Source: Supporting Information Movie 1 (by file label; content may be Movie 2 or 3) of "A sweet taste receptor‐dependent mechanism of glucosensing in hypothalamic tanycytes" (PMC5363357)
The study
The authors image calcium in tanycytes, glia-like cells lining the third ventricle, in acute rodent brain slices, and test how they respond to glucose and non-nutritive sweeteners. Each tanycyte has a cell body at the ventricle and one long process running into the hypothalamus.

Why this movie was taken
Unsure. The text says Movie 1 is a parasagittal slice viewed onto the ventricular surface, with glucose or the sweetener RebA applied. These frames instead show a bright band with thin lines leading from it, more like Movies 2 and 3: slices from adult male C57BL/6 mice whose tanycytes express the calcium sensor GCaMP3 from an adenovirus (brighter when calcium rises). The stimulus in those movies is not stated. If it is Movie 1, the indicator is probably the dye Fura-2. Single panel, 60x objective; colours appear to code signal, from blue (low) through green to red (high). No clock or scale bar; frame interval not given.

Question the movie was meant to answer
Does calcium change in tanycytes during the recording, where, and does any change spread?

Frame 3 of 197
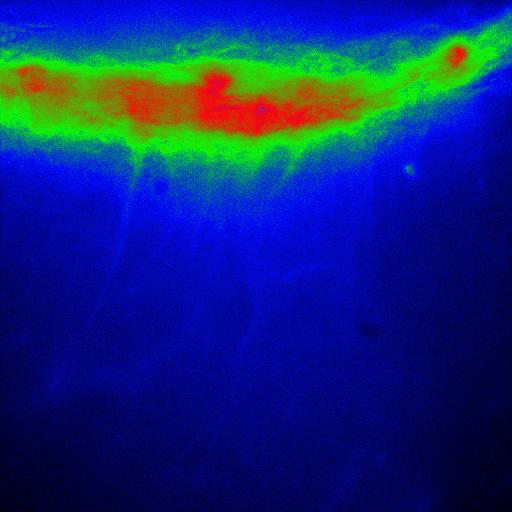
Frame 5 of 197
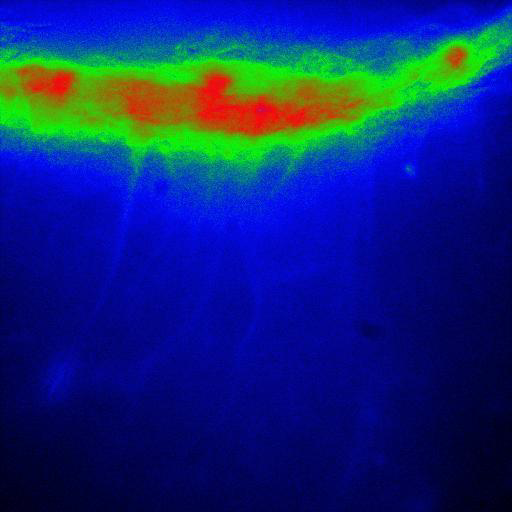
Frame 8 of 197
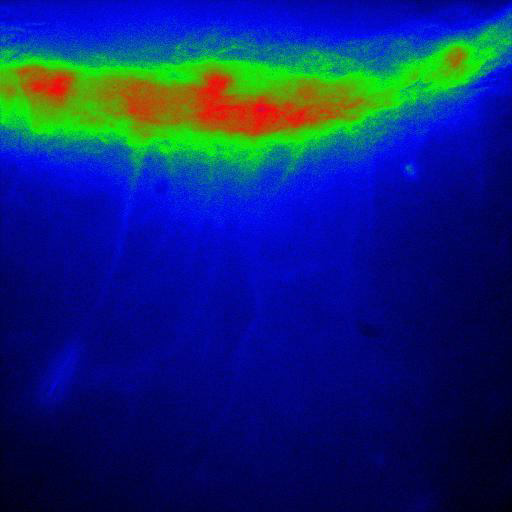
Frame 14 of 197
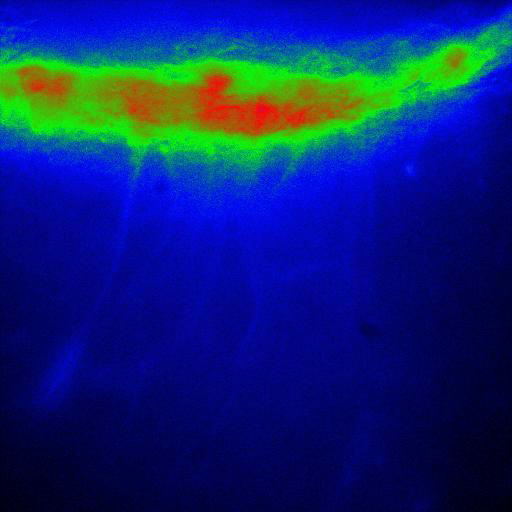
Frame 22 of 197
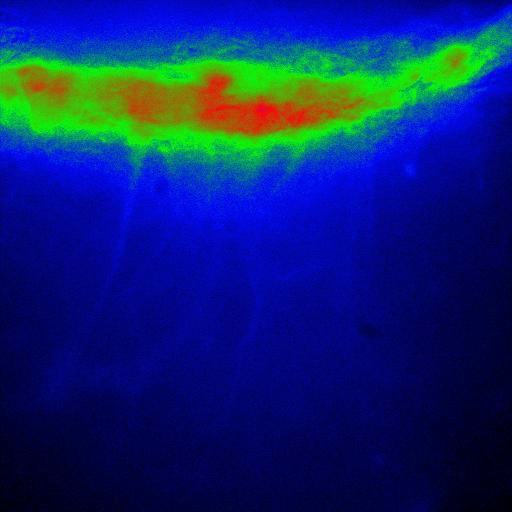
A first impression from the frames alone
One deep process repeatedly carries calcium toward the ventricular wall, opposite to the direction reported for stimulated tanycytes. Seen: about ten separate rises (near 4, 14, 26, 40, 54, 76, 93, 111, 143 and 184) light the deepest visible stretch first and then stretches nearer the wall, clearest at 14-16, 53-55, 142-144 and 183-186. None enters the wall. Established: stimulated tanycytes have been seen sending calcium down the process, away from the cell body. Inference: this may be ongoing signalling that starts at a distal ending on a vessel or neuron, or the process may belong to another glial cell. The background mentions no parenchyma-to-ventricle traffic, and the repeated direction makes a chance sequence unlikely.

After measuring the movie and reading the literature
Deep glial fibre repeatedly signals toward brain ventricle
In one brain slice, one fine deep fibre carried twelve calcium waves toward the fluid-filled ventricle and none away from it, usually fading or stopping well short of the wall; the source paper already says signals travel both ways along such fibres.

What cannot be tested here comes first: whose process this is, where its waves start and what triggers them. The start lies outside the frame, there is no stimulus log, and there is no cell stain for this slice.

What is seen is clear. A faint process in the lower right lights up ten times in movie 1. Each time the front begins at the deep frame edge and moves toward the ventricular wall (10 of 10, rho 0.92-1.00). The companion movie s002 shows the same field during a massive wall response, and the same process fires twice more the same way (2 of 2). The same type of measurement recovers outward travel in two of four stimulated processes there, with two unclear, so it is not blind to the other direction. The field does not drift and the film is not reversed. All twelve events come from one process in one slice.

Six of ten waves reach a fixed bright spot with short side arms; four fade before it. No repeatable track continues from the spot to the wall. Whether the wall stays silent is less certain than it first looked: no event exceeds the 95% random-time level, but eight of nine lie above its median, at scattered sites. The spot could be a swelling or branch of a tanycyte process leaving focus, or the centre of another glial cell. Staining that confines GCaMP3 to tanycytes favours the first; the missing link to the wall and the side arms speak against it.

The first reader's suggestion that this traffic is undescribed does not hold. The source paper says tanycyte processes carry calcium in anterograde and retrograde directions and cites the GCaMP3 movies for it. The file numbers differ from the text: s001 and s002 are those movies, and s003 is the surface-view movie. Firing a neuron is known to start tanycyte calcium waves along a single filament (PMC11041654), and stimulating a soma sends a wave outward (PMC7322081).

What is left is a description of one process: repeated one-way waves, some failing, at intervals lengthening from 9 to 42 frames. The lengthening was noticed after the fact and begins with the recording, so light or slice settling may contribute, although blue light did nothing at GCaMP3 cell bodies. Two other active spots spread both ways, so this is no general rule. A cell fill, a vessel label and a wider field would settle identity and origin.

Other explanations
1. Another GCaMP3-positive parenchymal glial cell, with soma or branch point at the bright spot and the wave running along its own process. For: blob with side arms, no wall continuation. Against: reported promoter specificity; tanycyte processes also bear swellings and boutons (PMC7818493). Probability 0.33. A cell fill or staining would decide; cannot be run here.
2. Trigger by illumination or slice settling. For: first event at frame 3 during the initial fade, and lengthening intervals. Against: blue light evoked nothing in GCaMP3 control tanycytes, measured at cell bodies (PMC7322081). Compatible with either cell identity; about 0.2 as contributor.
3. Response to an unmarked stimulus or wash-out. For: stimulus log unavailable. Against: no large wall response in movie 1, unlike movie 2. About 0.1 as contributor.
4. Drift, moving structure, reversed playback or compression. Tested and excluded; below 0.02.

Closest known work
Nearest: PMC5363357 (source, opened): retrograde and anterograde calcium propagation in tanycyte processes, from this movie pair. Left as new: only the description of one process (10 of 10 plus 2 of 2 events one way, 4 of 10 failing before the spot, lengthening intervals).
PMC11041654 (opened, passages): action potentials in a neuron trigger tanycyte calcium waves that begin in a single filament and spread to adjacent tanycytes; similar route, but evoked and reaching neighbours.
PMC7322081 (opened, passages): stimulating a tanycyte soma sends a calcium wave along its process at about 2.4 um/s; opposite direction, evoked.
PMC5681271 (opened, passages): ATP release travels down processes at 3.6 um/s; opposite direction, evoked.
PMC5589884 (opened, passages): agonist-evoked calcium in tanycyte bodies and projections; no direction found.
PMC7818493 (opened, passages): swellings, boutons and vessel or neuron contacts on tanycyte processes; anatomy only.
PMC8806189 (opened, passages): compartment-restricted calcium transients in Muller glia; another cell.
PMC6476911 (review, keyword search only): no match for wave or retrograde terms.

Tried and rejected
Drift or focus sweep (shift no more than 0.05 px). Reversed playback. A one-direction bias of the method (it finds outward order in 2 of 4 stimulated processes). Broad field brightening (14 of 16 shifted track-event pairs silent). Clear arrival at the wall (0 of 9 above the 95% null, though 8 of 9 above the median; so weak arrival is not ruled out). Reach set by the preceding interval (rho 0.31, p 0.42). A general one-way rule: the left deep spot and the centre process light locally and widen both ways. The (400,235) blip as continuation (1 of 10 events).

